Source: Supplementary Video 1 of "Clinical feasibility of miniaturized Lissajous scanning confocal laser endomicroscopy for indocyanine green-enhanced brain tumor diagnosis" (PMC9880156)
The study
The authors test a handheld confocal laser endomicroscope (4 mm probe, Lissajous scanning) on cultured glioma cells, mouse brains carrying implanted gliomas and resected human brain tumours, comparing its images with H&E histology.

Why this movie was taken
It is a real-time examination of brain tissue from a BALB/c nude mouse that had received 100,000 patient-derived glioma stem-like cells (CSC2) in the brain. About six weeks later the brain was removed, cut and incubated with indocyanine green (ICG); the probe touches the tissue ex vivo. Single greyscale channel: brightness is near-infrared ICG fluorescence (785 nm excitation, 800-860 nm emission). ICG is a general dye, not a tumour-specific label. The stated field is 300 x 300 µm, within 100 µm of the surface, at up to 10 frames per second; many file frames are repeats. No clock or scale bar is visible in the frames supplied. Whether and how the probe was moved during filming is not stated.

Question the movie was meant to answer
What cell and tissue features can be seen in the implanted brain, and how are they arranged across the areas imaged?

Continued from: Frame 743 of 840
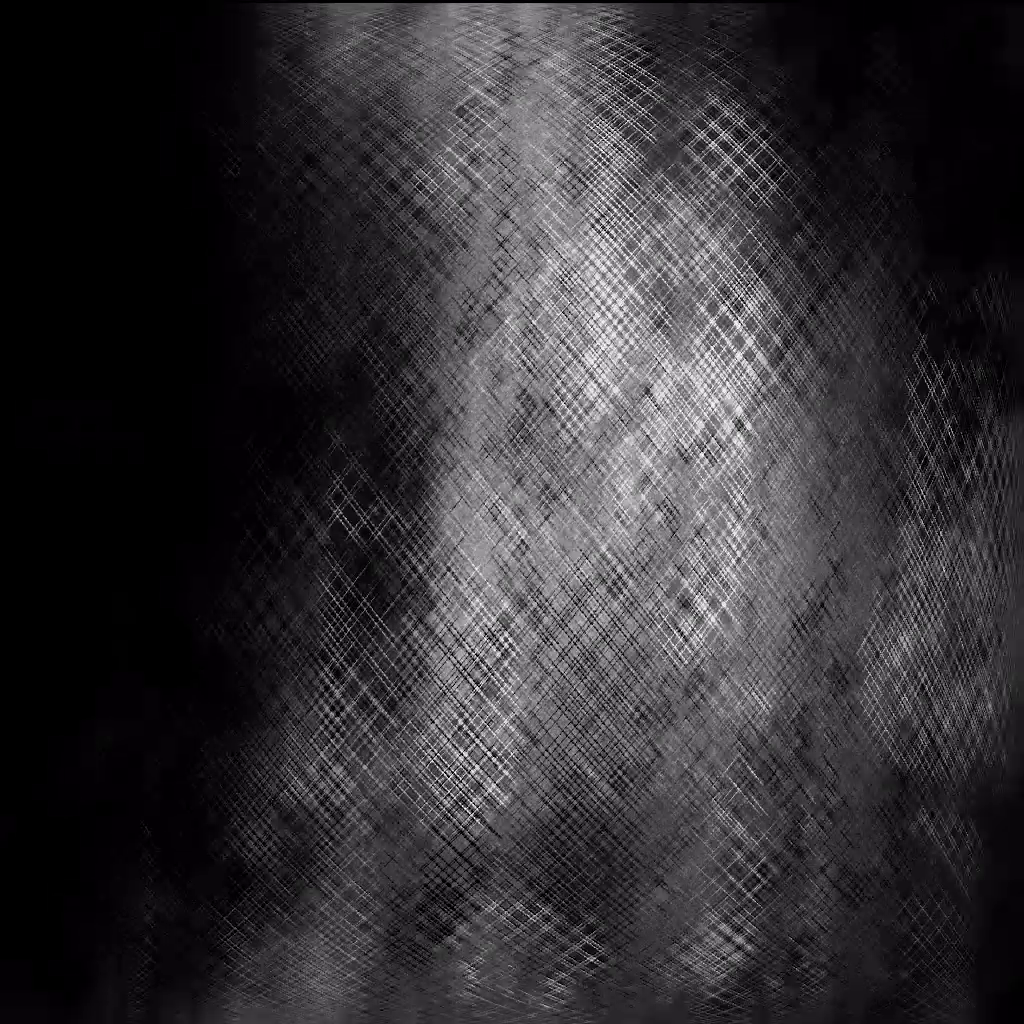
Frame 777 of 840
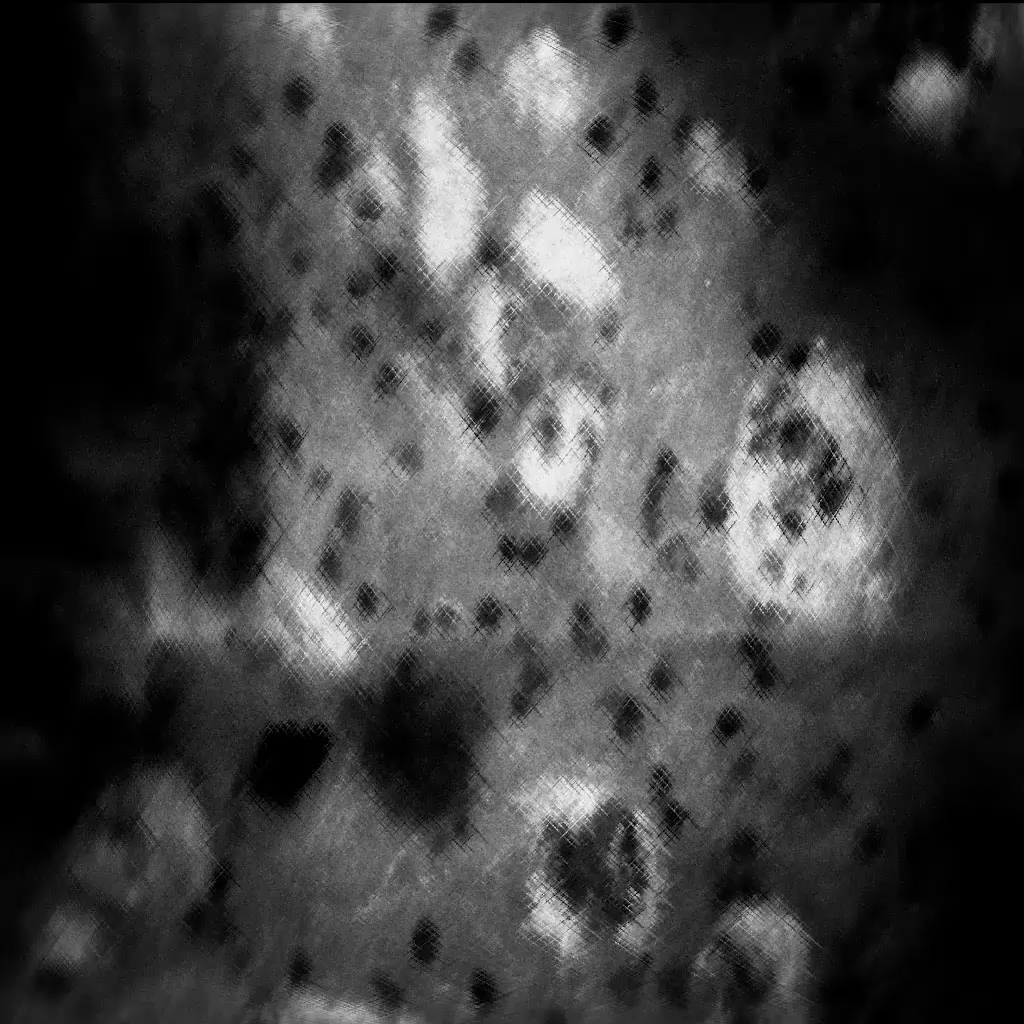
The brain tissue settles, slides again and settles once more, and its cells and fascicles keep their spacing across a shift of roughly 60 µm. That rigid displacement again means movement against the probe, not migration.

With the whole group in view, cells are packed very unevenly among axon bundles. Small ICG-bright fascicles hold few or no cells, whereas one about 50 by 80 µm contains roughly a dozen, and another is reduced to a bright rim around a tight dark core. This supports cell groups growing inside fascicles and displacing myelinated axons, as infiltrating glioma could, though perivascular or glial clusters remain possible. Neuropil between them keeps well-spaced somata.

A sharp, angular black profile shows no cells at either stop, favouring an emptied vessel or tear; its diffuse neighbour could be a deeper hollow or cluster.

The straight brightness step and the straight inner edge of one dim flank travel with the tissue. Both coincide with the limits of areas scanned at earlier stops, and the scanned side is the brighter one. Earlier illumination or probe placement probably left this imprint, so these edges mark neither a nest boundary nor bleaching.

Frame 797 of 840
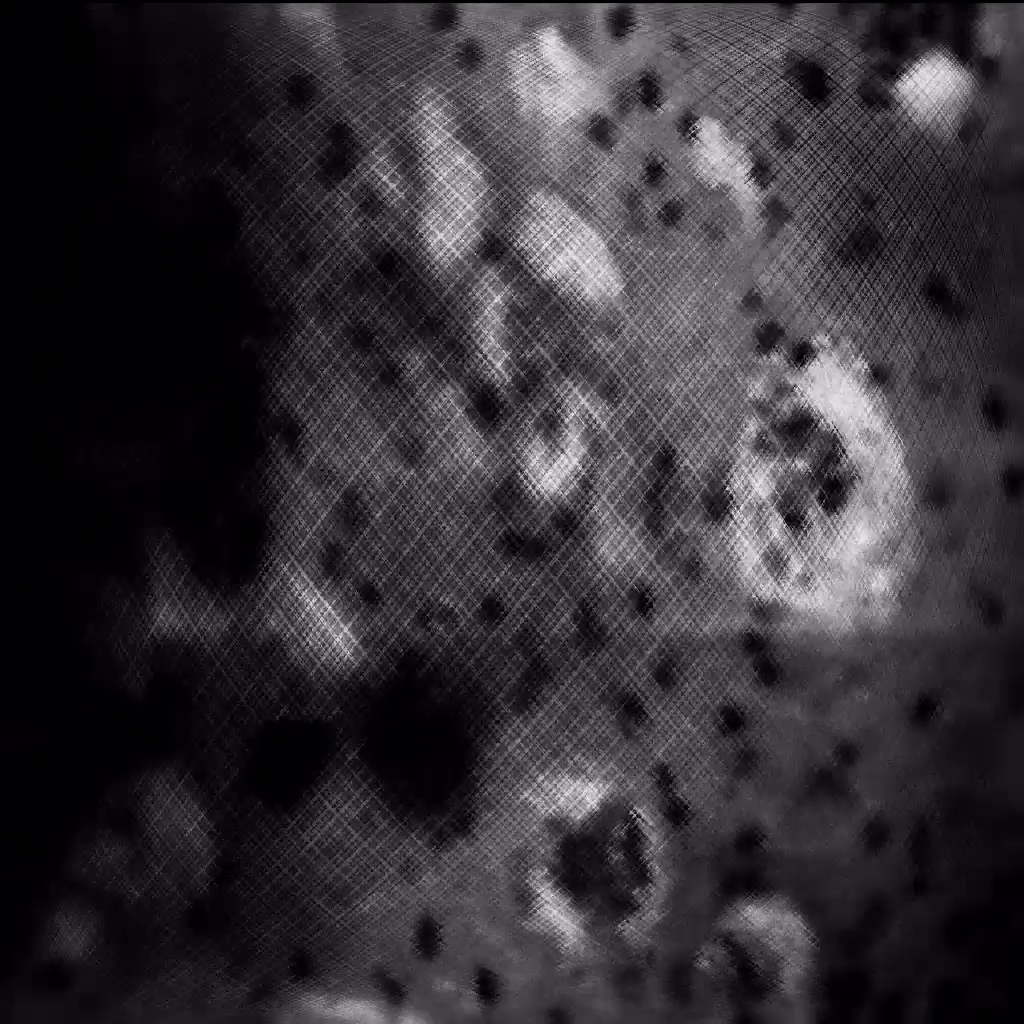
The tissue stays in place, its cells keeping their neighbours to within a few micrometres, while contact or focus swings across it. The section first sharpens, then the parenchyma beyond the large cell-filled oval brightens as the opposite side, with its fascicles and dark hollow, fades. Such opposite changes in fixed structures again argue against dye uptake, loss or cell death.

The newly visible flank is neuropil with well-spaced somata, about 7-10 µm across. Its compact ICG-bright fascicle is the cap at one end of the earlier compact cluster, so that cluster lies just beyond, at the far corner. On this side the dimness was largely contact or focus. The straight brightness step persists through the swing, as expected of an imprint left in the tissue by earlier scanning.

The large oval's outer wall now shows as a broad, nearly cell-free band, probably myelinated axons, around an off-centre cell group. Crowding ends there rather than spreading into the neuropil, which fits growth confined within a fascicle, though a perivascular or glial cluster remains possible.

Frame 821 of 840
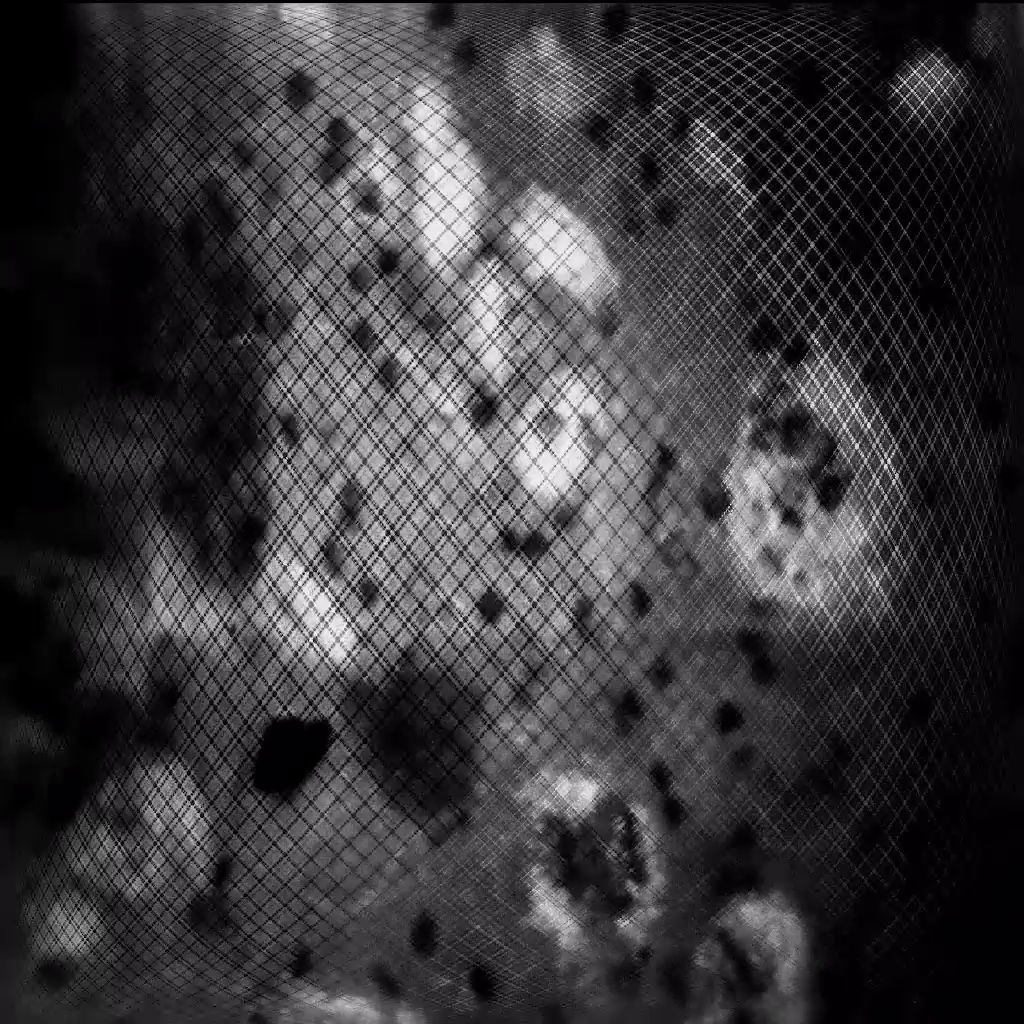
The tissue rests through most of this interval, then contact or focus swings back, brightening the fascicle-rich side as the flank beyond the large cell-filled oval goes dark. Cells shift by no more than a few micrometres, so again nothing suggests migration, dye loss or death.

While still, the neuropil shows fine bright strands near a larger dark body, probably neurites beside a soma, though small vessel walls are possible. Dark cells also line the large oval's tip. Those crowding the bright fascicle at the far corner are the near end of the earlier compact cluster against its cap, so the cluster and the oval are separated by neuropil with well-spaced somata.

The swing separates the two dark profiles: the angular one stays black and sharp-edged, supporting a vessel lumen or tear, whereas its neighbour turns mottled grey with a lobed edge, which favours a weakly stained cell group over a hollow. A hook-shaped fascicle fills into an oval about 25 by 40 µm enclosing a small dark cell, perhaps an oligodendrocyte, so its earlier open shape depended on the optical section.

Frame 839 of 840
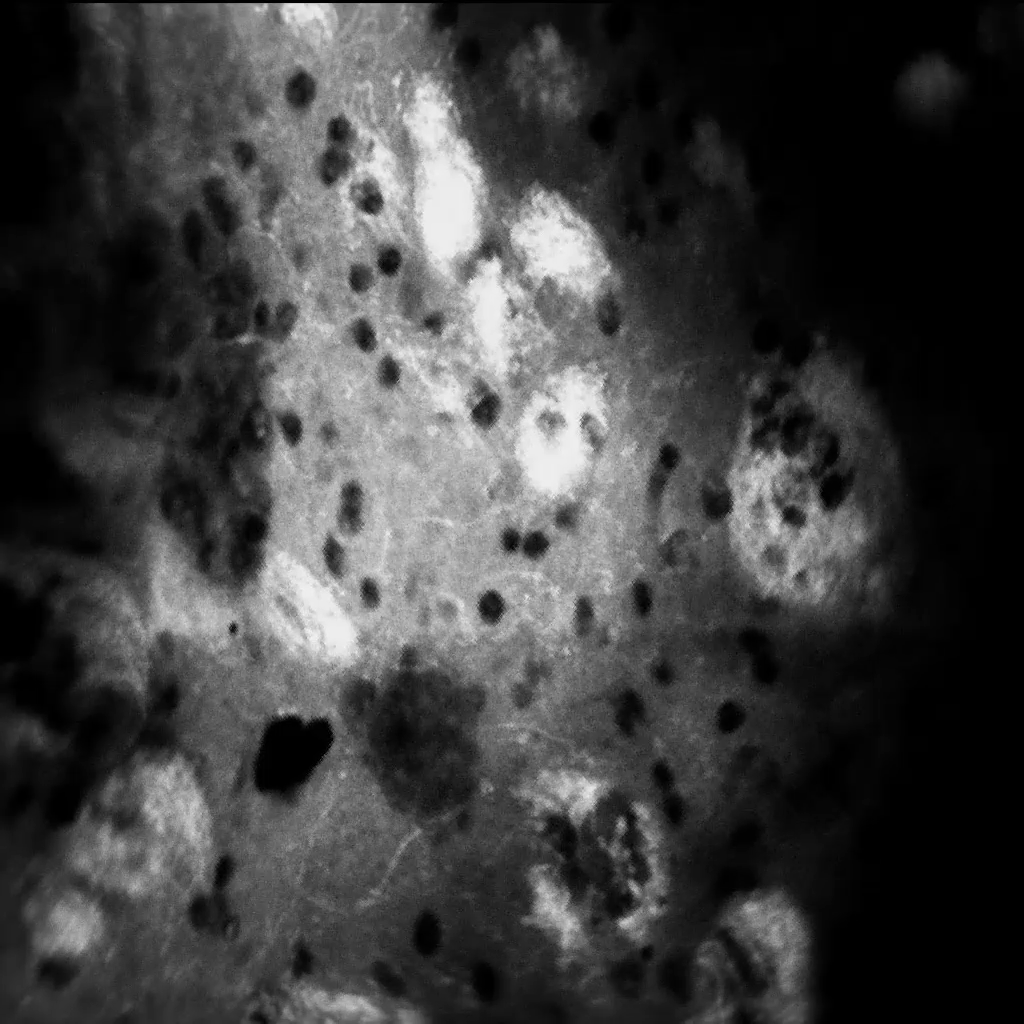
The tissue comes to rest, and the movie ends with its cells and fascicles in place. The mixed scan lines clear early, and ICG contrast then holds steady without visible migration, bleaching or death.

The stable section resolves the profile beside the angular black one as a probable cell cluster. It has a lobed outline, about 35 by 45 µm, and a mottled interior with faint rounded bodies. The black profile stays empty, as a vessel lumen or tear would.

Another dense group, with thin rims and some grey interiors, resolves on the formerly dim flank beside a fascicle. Its straight inner brightness edge coincides with the limit of an area scanned earlier, so only the cells, not that edge, should be read as anatomy. Inside the bright-rimmed oval, beaded strands run between dark cells, probably axons separated by the growing group. By contrast, the hook-shaped fascicle holds just two grey bodies, perhaps oligodendrocytes, and neuropil somata stay well spaced.

This patchy crowding within and beside white-matter bundles fits infiltrating glioma, but ICG alone cannot distinguish human graft cells from mouse glia or perivascular cells.

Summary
A human glioma graft can grow in nude-mouse brain because T-cell rejection is lacking. In this excised slice, ICG soaks in and reveals tissue by differential binding. Probably myelinated fascicles bind strongly, fine neuropil moderately, and most nuclei or cell bodies weakly.

Frames 59-305 show a crowded nest of rounded cells with bright rims, a compact cell cluster and cell-containing axon bundles beside neuropil with well-spaced somata. The tissue then slid past the probe (about 317-377, with a pause at 347-363) and rested until about 703. It slid again (about 703-777, pausing at 721-735 and 751-763) and stayed in place to 839.

Shared landmarks link these views. The cluster, its bright cap and the large cell-filled oval of frame 59 reappear at 515, displaced by about 130 µm, and the oval, cap and small fascicles of 515 reappear at 839, displaced by about 125 µm. The movie therefore surveys one continuous, overlapping area. Opposite brightness swings (103-143, 791-825) fit changing contact or focus. Straight brightness edges at 727-839 coincide with limits of earlier scan fields, so they are not tissue boundaries. No migration, division, swelling or death was visible, so this is a survey of architecture, not of tumour behaviour.

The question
The movie answers this partly. It clearly shows cell outlines or dark bodies, fine strands, fascicles and uneven cell packing. Frame 241 (with 59 and 143) best shows the crowded nest of cells about 9-20 µm across, meeting neuropil and bundles. Frame 515 shows the compact cluster, cell-filled ovals, nearly cell-free fascicles and another bundle flanked by crowded cells. Frame 839 shows similar patchy crowding farther along. Frames 339 and 743 resolve few or no cells because the tissue is moving.

The arrangement fits a dense tumour region with smaller groups along white matter. ICG cannot identify human cells, however, and the movie includes no normal-brain control or matched histology. Tumour, glial and perivascular cells therefore remain unseparated.

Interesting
1. Crowded cells occupy some fascicles while neighbours stay almost empty (515, 839). Glioma may be entering selected bundles and parting their axons. In other work, human glioma stem cells grafted in striatum migrated around axon bundles (PMC6503361), whereas a glioma line in brain slices followed vessels rather than tracts (PMC6818150). The pattern is clear; this cause is moderately likely, with host glia an alternative. Human-specific nuclear staining with myelin and oligodendrocyte markers, compared with ungrafted striatum, would test it.

2. Grey-interior and nearly black cells lie within the same nest and cluster (241, 515). They could differ in membrane integrity, protein content or cell state, or simply be cut at different depths. In a mouse glioma, ICG filled cytoplasm around dark nuclei (PMC13597325), so some black bodies here may be nuclei alone. The difference persists, but its meaning is uncertain. Depth stacks with nuclear and viability dyes, followed by human-cell staining, would separate these.

3. A lobed cell group about 35 by 45 µm lies in neuropil beside a sharp, empty profile (839). It could be a tumour satellite near a vessel, but the profile might be a tear, so confidence is low. Laminin or CD31 staining with human-cell markers in serial sections would show whether a vessel and graft cells are present.

4. Tissue scanned at an earlier stop is brighter than its unscanned surroundings, by about 1.3-1.7 times across the clearest edge (727, 777, 811, 839). The match to earlier fields is good and bleaching would do the opposite. Light might relieve ICG self-quenching, but this is a guess. Repeated scanning of one field at fixed contact, in tissue and in ICG-albumin gel, would test it.

